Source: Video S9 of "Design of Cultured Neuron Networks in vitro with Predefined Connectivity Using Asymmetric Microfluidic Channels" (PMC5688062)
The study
The authors plate hippocampal cells from embryonic (E18) mice in two chambers, called Source and Target, of a PDMS microfluidic chip on coated glass. The chambers are joined by microchannels made of repeated asymmetric segments ("Zig-zag", "Spines" or "Triangle") linked by narrow bottlenecks about 5 µm wide. The walls of each segment converge towards the Target side; some shapes also have lateral traps. They test how shape affects neurite growth.

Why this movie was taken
It is a close view of neurites inside microchannel segments with traps. Phase contrast, 20x objective, no fluorescent marker; bright outlines are channel walls. The series was acquired at one image per 20 min between about 1 and 10 days after plating; the exact days, the playback interval and the scale of this clip are not given. The segment looks like the zig-zag type with horn-shaped traps, and the left side is probably towards the Target chamber, but neither is labelled.

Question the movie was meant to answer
How do neurites grow within a segment, and what do they do at its walls, corners and bottlenecks?

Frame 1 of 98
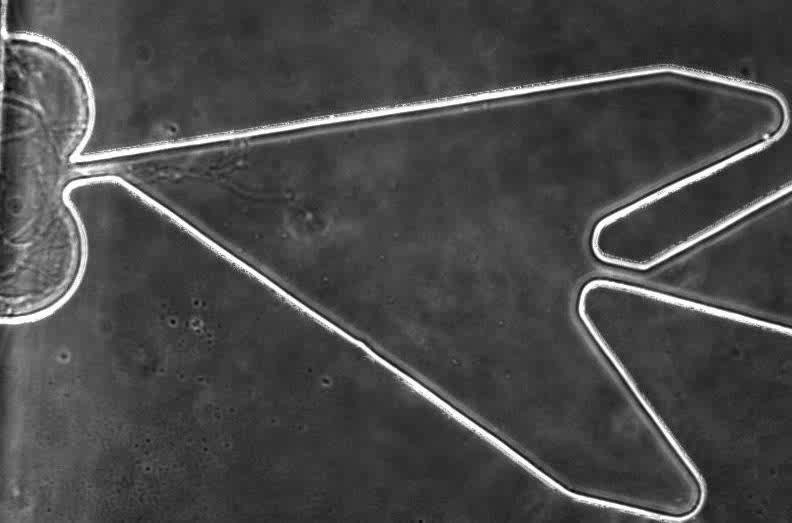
Embryonic hippocampal neurons extend neurites into this microchannel from chambers outside the view. Each neurite is led by a growth cone, whose actin-rich filopodia and lamellipodia probe and grip the coated glass while microtubules advance behind to consolidate the shaft. In other cultures, growth cones follow edges because a stiff shaft resists sharp bending and the PDMS wall blocks sideways advance. The segment exploits this: its long walls should funnel neurites arriving at the wide end into the narrow bottleneck, whereas neurites entering through that bottleneck meet diverging walls and, if they follow them, horn-shaped dead ends beside the far exit. The movie tests whether neurites follow walls, turn at corners and find the exits.

Now the lobed compartment beyond the narrow end already holds a mesh of fine processes, some curving along its rounded wall. A few thin, irregular neurites fan out just inside the segment from the bottleneck, reaching roughly a quarter to a third of its length; a faint patch near their front may be a growth cone or debris. The traps and far bottleneck show no clear neurites. This layout suggests entry from the narrow end, against the intended direction if that is the Target side, but one frame cannot establish growth direction.

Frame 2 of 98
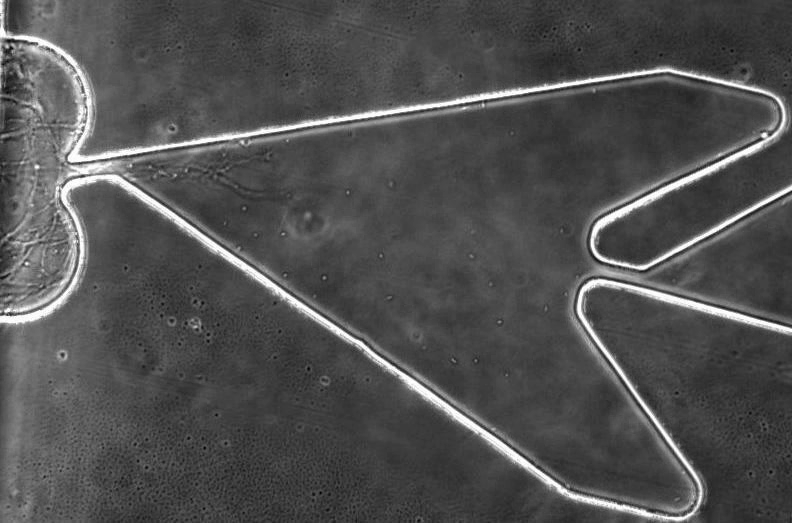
The neurites inside the segment show no clear advance over this interval. Sharper focus across the whole field, including the PDMS texture and scattered particles, accounts for most of the difference. It does resolve their arrangement: a loose strand of thin, beaded processes leaves the narrow bottleneck and splits a short way in, one arm angling toward the nearer long wall and the other curving into the open floor. This could be one branching axon or several neurites that travelled together through the constriction and then separated; phase contrast cannot tell them apart. The arm near the wall looks slightly longer, but focus could explain that. Neither arm is clearly pressed against a wall, so adhesion to the coated glass is probably enough to support growth here without edge guidance.

The round patch ahead of the neurites has stayed put and blurred while they sharpened, so it is more likely out-of-plane material than the growth cone I suggested.

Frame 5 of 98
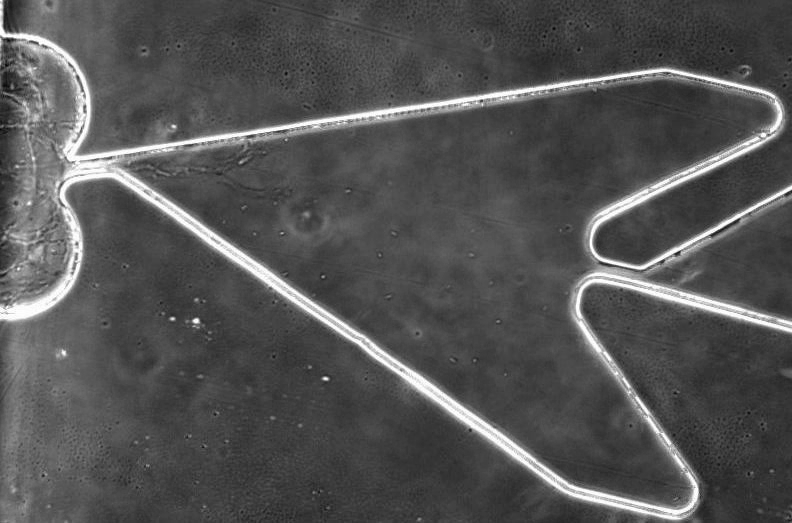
The neurites that came through the left bottleneck are probing more than elongating. The arm nearest the long wall keeps changing its outline: a fine process that led along the wall is lost, a short side process reaches up to the wall, and the arm then lies as a thicker, kinked strand whose reach is, if anything, slightly shorter. This fits filopodia and small branches being extended, tested and partly withdrawn, with the wall perhaps now offering a contact, though its halo hides whether they touch. The lower arm keeps its curve across the open floor, and its feathery tip, probably a growth cone, makes no clear net advance. Actin can remodel there without microtubules consolidating new shaft.

Just beyond the far bottleneck, in the narrow end of the neighbouring segment, a wispy, flared structure becomes sharper. It was already there as a blur in the first image and has not moved, so refocusing explains the change, and nothing yet shows a growth cone arriving from that side.

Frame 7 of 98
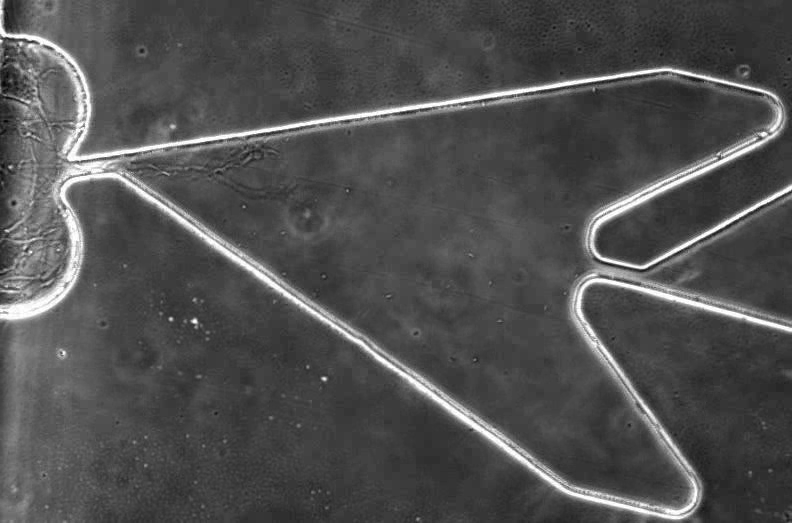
The neurite arm nearest the long wall is now advancing a little as well as probing. Its end reaches slightly farther along the wall in each image and has broadened into a tangle of short, looped processes, as expected of a growth cone spreading and branching, or of two tips crossing. It stays just off the wall and roughly parallel to it, so the wall may be steering it, though attachment to the coated glass alone could hold this course. The lower arm keeps its curve over the open floor, and its frayed tip gains little, if anything. The shafts behind both tips hold their paths, suggesting that they are anchored and that change is concentrated at the ends.

The wispy structure beyond the far bottleneck has persisted through the focus changes, so it is probably real material there. It has not moved toward the opening, however, so a growth cone arriving from that side remains unproven.

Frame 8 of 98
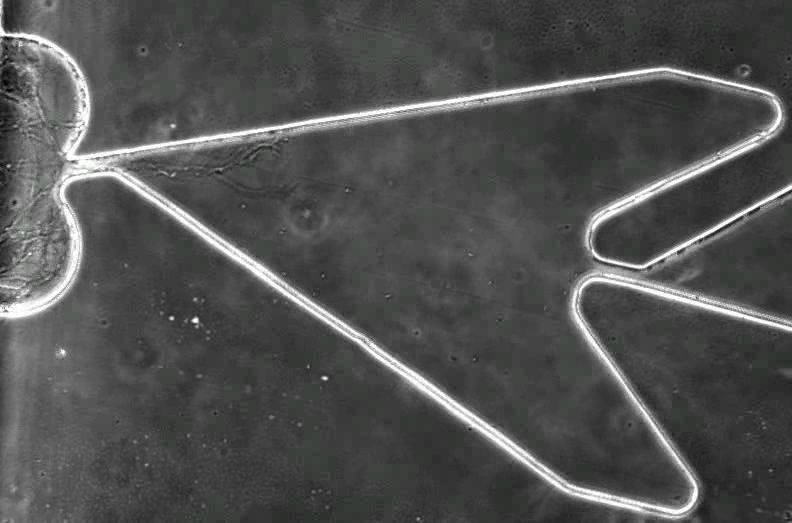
The neurite arm nearest the long wall has gained slightly at its tip, and its foremost processes now angle toward the wall rather than running parallel to it. The looped tangle of the previous image has partly resolved into a more elongated strand, as expected if the growth cone withdraws some side processes and keeps those with better grip. The gain is small and the wall's halo covers the tip, so contact is still unproven. The lower arm keeps its curve and its frayed tip shows no clear advance, while both shafts hold their paths.

Beyond the far bottleneck, dark beads line one long wall of the neighbouring segment. The same wall was beaded three images ago and clean in the previous one, so they are probably an uneven PDMS edge brought out by focus rather than varicosities of a neurite. The wispy structure nearby has not moved, which weakens the idea that it is an advancing growth cone.

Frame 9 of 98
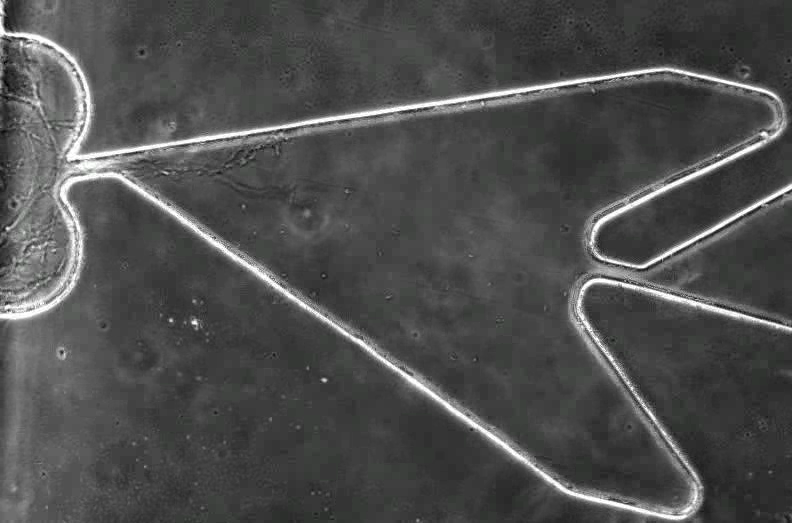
The neurites inside the segment pause in net growth while their tips keep remodelling. The arm nearest the long wall ends about where it did before, but its foremost processes have rearranged into a short, branched tuft reaching toward the wall. That is probably a growth cone swapping filopodia without yet consolidating new shaft. Contact is still hidden by the wall's halo. The lower arm keeps its curved path across the open floor and its frayed tip has not clearly gained, so both shafts still appear anchored to the coated glass.

The dark beads beyond the far bottleneck have largely faded again, while similar dark specks now line several walls at once, including the traps where no neurite leads, which supports reading them as wall edge. The wispy structure near that bottleneck still has not moved, so nothing yet shows a neurite arriving from that side.

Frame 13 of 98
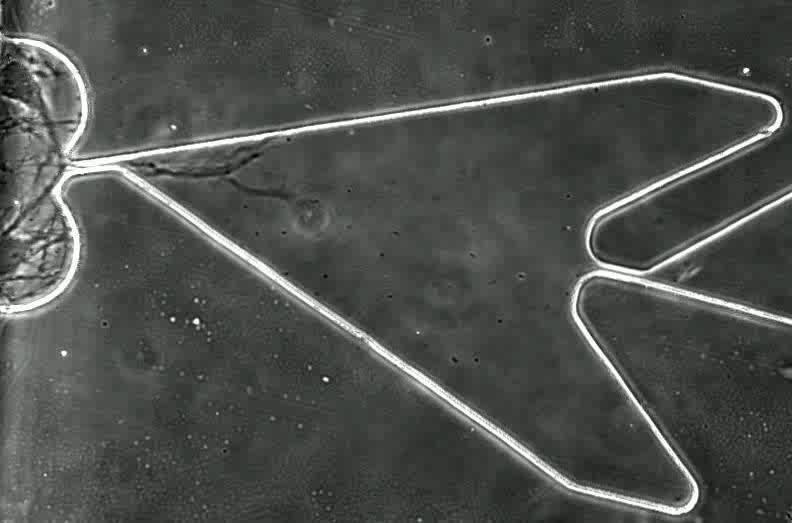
The neurites inside the segment are holding their ground: neither tip shows a clear net gain, and the changes near the wall are no larger than those caused by refocusing. The new focus does clarify their layout. At least two processes leave the bottleneck side by side, meet or cross a short way in, and then part at a Y-shaped fork. This corrects my earlier picture of a split near the entrance. They may be neurites adhering to one another as a bundle, then separating as their growth cones take different routes, though a true branch would look the same.

One arm bends up to the wall's halo; the other crosses open floor and ends just short of the stationary round patch. In the lobed compartment, dark strands converge on the same bottleneck, which supports entry from there. The wispy structure beyond the far bottleneck now looks like a compact, isolated sliver with no visible shaft, so it is probably debris.

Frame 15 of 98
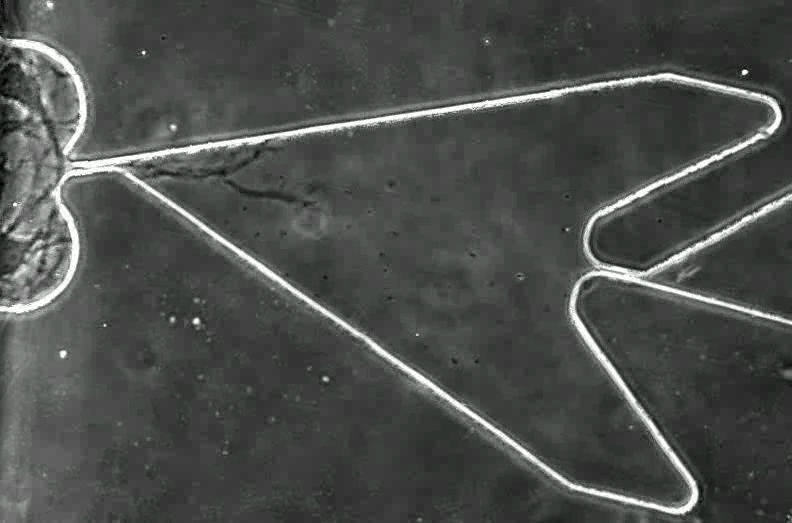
The neurite crossing open floor has resumed elongating. Its tip, which had stopped just short of the round patch, now reaches the patch's upper edge, and most of the gain came early in the interval. The segment behind it looks darker and more continuous, as expected if microtubules are filling ground its growth cone had already explored, though focus also affects contrast. This is the clearest sign so far of growth away from the left bottleneck, and it happens with no wall alongside, so grip on the coated glass is enough to support it. The patch does not shift as the tip arrives, which fits my view that it lies in another plane.

The other arm still climbs to the near wall. Its end now seems to level off and run a little way along the wall, possibly the start of wall following, but the gain is small and partly hidden by the halo. The fork between the arms stays in place, so both shafts remain anchored.

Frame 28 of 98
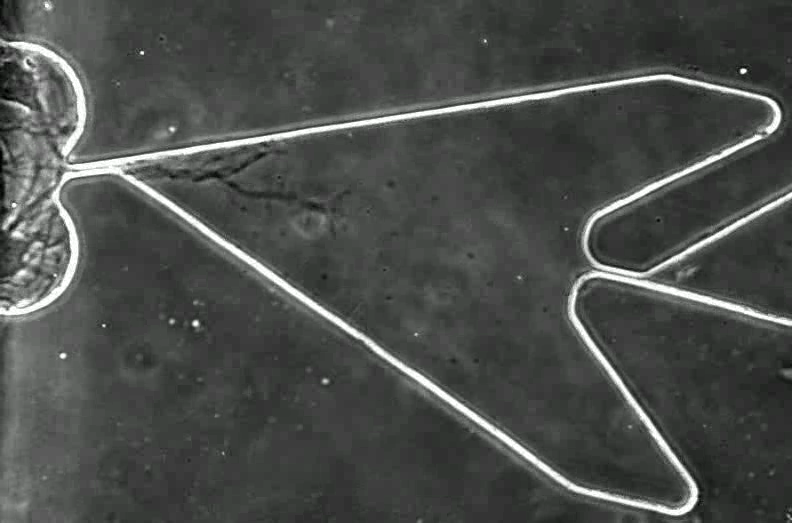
The neurite on the open floor is advancing slowly, and its growth cone has spread. Its tip, last seen at the upper edge of the stationary round patch, has crept just past it. By the end it splays into several fine processes, one angling up and another down, while the shaft keeps its course. Filopodia are probably sampling several headings with no wall in reach, before microtubules commit to one; early branching would look similar. Most of the splaying appears late.

Behind the tip, a short spike juts down from the shaft near the fork for a single image and is gone in the next, so even the anchored shaft is putting out trial protrusions.

The other arm still reaches the near wall but gains nothing clear along it, so the wall following I suggested is not supported; it may be stalled there.

In the lobed compartment, the strand from the upper lobe to the bottleneck blurs for a couple of images and then returns on a slightly different line, so focus explains the fading and the strand has at most shifted. No new tip has clearly emerged into the segment.

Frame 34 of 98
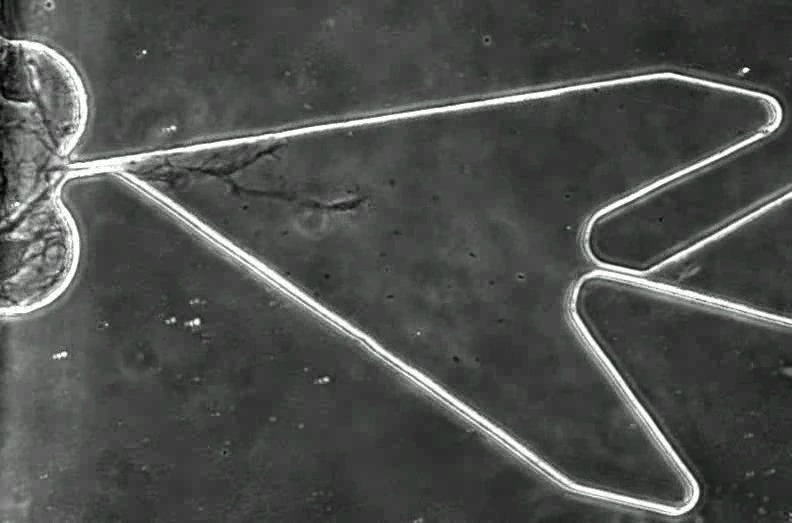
The neurite on the open floor appears to be choosing a heading. Its growth cone, splayed up and down beside the round patch in the previous image, has narrowed into a thicker, darker tip that continues along the shaft's line and ends clearly beyond the patch, with a small fork at its front. Probably the off-axis filopodia were withdrawn while microtubules entered the favoured process. The gain is modest and gradual, and no wall is within reach to steer it.

The short spike near the point where the two arms part has returned at the same place. This time it persists over several images, lengthens, then shortens again without becoming a branch, which suggests that a consolidated shaft can still put out filopodia or trial branches. The arm at the near wall rearranges its fine processes but gains nothing clear.

In the lobed compartment, two dark strands now run close together from the upper lobe to the bottleneck, so neurites there still converge on this opening.

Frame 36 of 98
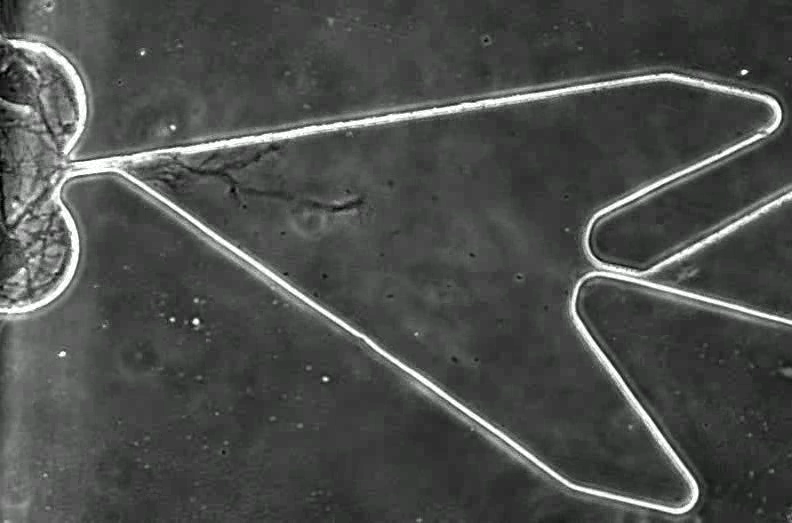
The shaft is making another attempt to branch where the two arms part. The downward spike that I described as shortening without becoming a branch has grown out again as a thicker, kinked process, so that trial was not finished. Most of the growth comes first, when it reaches a dark speck that was already lying on the floor; it then holds nearly that length, with its end thinner. Renewed actin-driven protrusion from the same spot is likely, perhaps because the cytoskeleton or adhesion there favours it. Whether microtubules have entered to stabilise it cannot be seen.

The growth cone on the open floor gains no ground. Its frayed front narrows slightly while its tip stays just beyond the round patch, which fits a pause with filopodia still turning over. The arm at the near wall does not advance either. Fine processes just inside the bottleneck look more distinct, but sharper focus could explain that, so I do not count them as new arrivals.

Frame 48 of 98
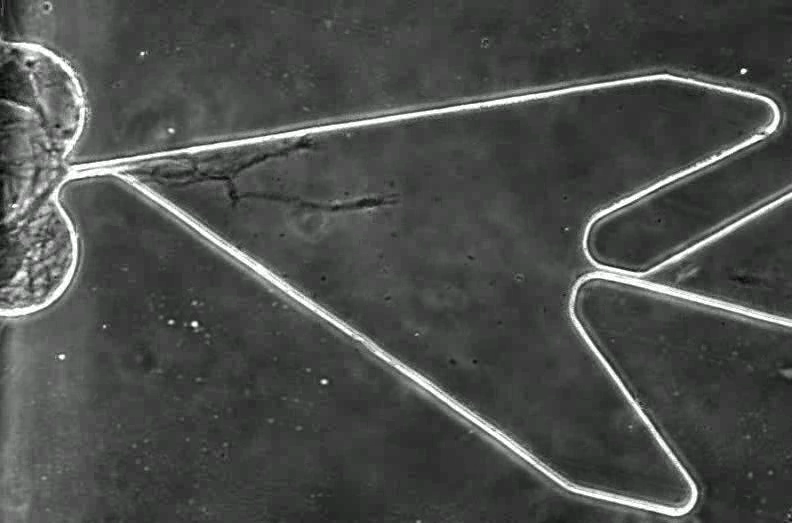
Neurites now appear to be approaching from both ends. In the neighbouring segment beyond the far bottleneck, a dark, branched process enters from the outer edge of view, then moves inward over successive images. It is probably a growth cone heading down the converging walls, which would be the intended direction if the left is Target. It has not reached the opening and its shaft lies out of view; unlike the stationary sliver nearby, it moves and changes shape.

Inside the segment, both arms lengthen. The open-floor growth cone splays, holds its ground, narrows, then gains again, which fits repeated cycles of actin exploration followed by microtubule consolidation. The other arm extends at a shallow angle along the near wall, so I no longer think it is stalled; wall guidance is now more plausible, though contact stays hidden. The trial branch at the fork thickens without clearly lengthening, so it is persisting, perhaps stabilised.

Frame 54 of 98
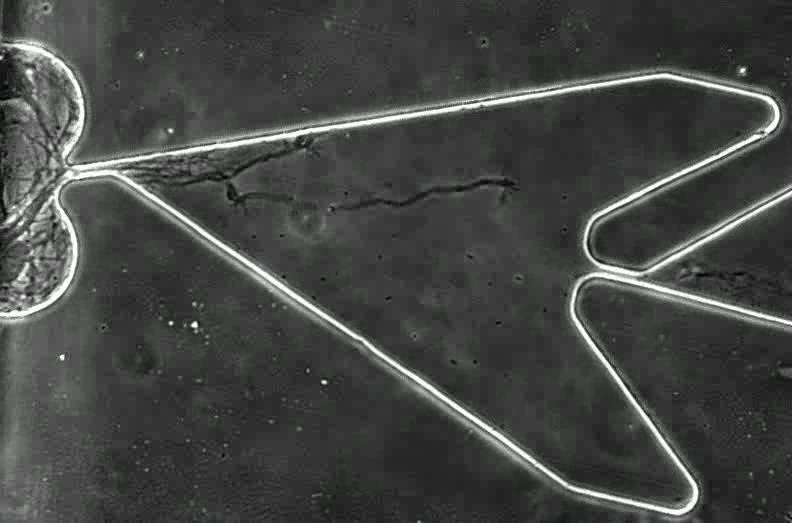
The open-floor neurite has switched from exploring to rapid elongation. Its tip holds while its fine processes remodel, gains slightly, then appears far ahead in the last image, leaving a continuous dark shaft past the round patch. Microtubules have probably consolidated a favoured heading, and no wall is alongside. Because contrast and detail in the lobed compartment also change abruptly, a recording gap may exaggerate this burst. The heading tilts toward the upper trap's inner wall rather than the far bottleneck.

Beyond that bottleneck, the incoming process nears the opening, reaching the stationary sliver, and now trails strands back out of view. This strengthens the case for a neurite growing down the converging walls, though it has not visibly crossed.

The near-wall arm rearranges its tip into a tuft without advancing, so sustained wall following remains unsupported. The trial branch thickens and splits at its end but hardly lengthens. More fine strands fill the fan near the left bottleneck, perhaps followers joining the bundle, although focus contributes.

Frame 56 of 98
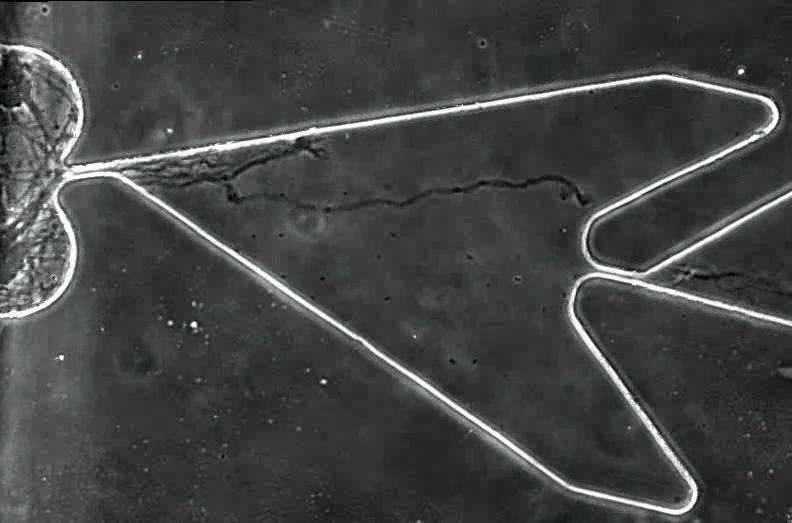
The open-floor neurite is still elongating fast, and its growth cone has just turned. It first gains ground toward the upper trap with a splayed, forked tip, then makes a similar gain while bending sharply down, ending just short of the rounded corner between that trap and the far bottleneck. Probably adhesion and microtubule entry came to favour the lower side of the growth cone. Unseen filopodia touching the wall could have triggered this, but the bend begins before visible contact. The trap heading I described was therefore temporary. Each of these gains is less than half of the preceding burst, so rapid growth is real here, while a recording gap probably still exaggerated that burst.

The shaft now reads as continuous back to the thick kink at the fork, so what I called a trial branch may be partly a bend in this neurite, held at an adhesion.

The near-wall arm only rearranges its forked tip. Beyond the bottleneck, the incoming strand is more distinct beside the sliver but has not visibly crossed.

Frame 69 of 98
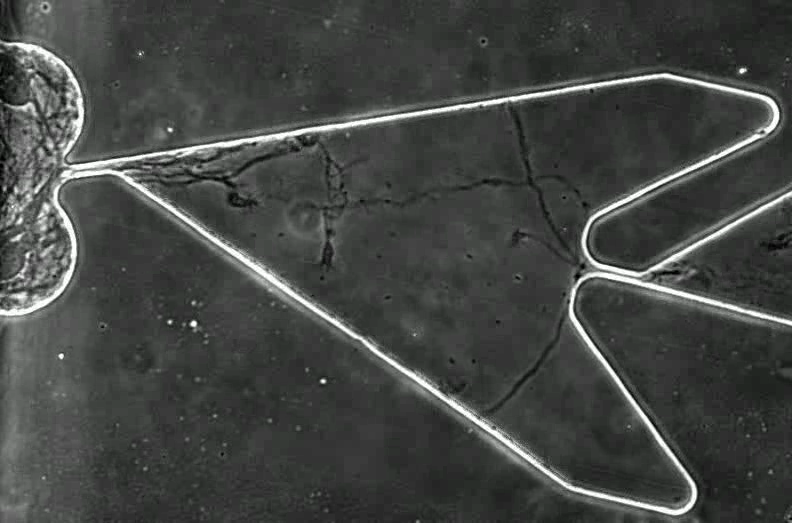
Neurites have now entered through the far bottleneck, the intended direction if the left is Target. First, the open-floor growth cone reaches the rounded corner of the upper trap and appears to touch it; whether it continues around the corner into the bottleneck is hidden by the wall.

In a single step soon after, two long strands link the far mouth to the two long walls, the upper one crossing the earlier neurite, and the near-wall arm has sent a thin process down as far as that neurite. The strands in the lobes are redrawn too, so a recording gap is likely and this growth was not seen. Both new strands end in frayed tufts at the walls, as growth cones arriving from the mouth would. The upper one stalls there, whereas the lower one's tuft creeps a short way along the wall toward the left bottleneck, so a wall may be deflecting it. A third process then visibly lengthens from the mouth into open floor and ends in a curled growth cone, the best evidence for entry. All three fan out instead of lining the traps.

In the same step the older open-floor shaft pales by about a third and looks beaded, and the kink at the fork rounds into a coiled knob. Its path can still be traced to the trap corner, so thinning or partial retraction is more likely than loss, though it is very faint beside the knob. The near-wall arm's downward process crosses it and lengthens, ever more slowly.

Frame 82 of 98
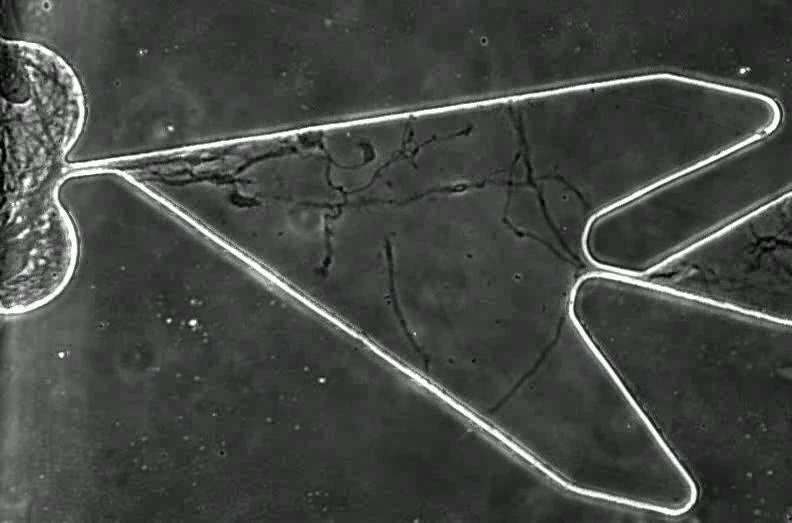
A neurite that entered by the far bottleneck has followed a wall and then left it. The tuft ahead of the lower strand creeps farther along the long wall toward the left bottleneck over the first images, then turns off into open floor as a forked growth cone; its shaft lengthens steadily and slows late. The halo hides the stretch between strand and tuft, but the step-by-step advance makes wall following likely. The straight wall probably steered the growth cone without holding it.

The third entrant's growth cone fans out, turns up and reaches the older processes. A swelling that had sat on the older neurite near the crossing slides along it toward the left bottleneck, starting just before that contact. It could be a growth cone using the shaft as a track, or a varicosity or cargo moving within it. The shaft darkens slightly and remains continuous.

From the left, one of the near-wall arm's new branches curls back in a hook. Another first runs beside the older neurite, climbs to the near wall, splits there and sends a process quickly toward the far end. The downward branch rounds into a bulb and draws back before creeping out again, while the coiled knob holds. Both populations now share the same floor, but phase contrast cannot show whether they form synapses.

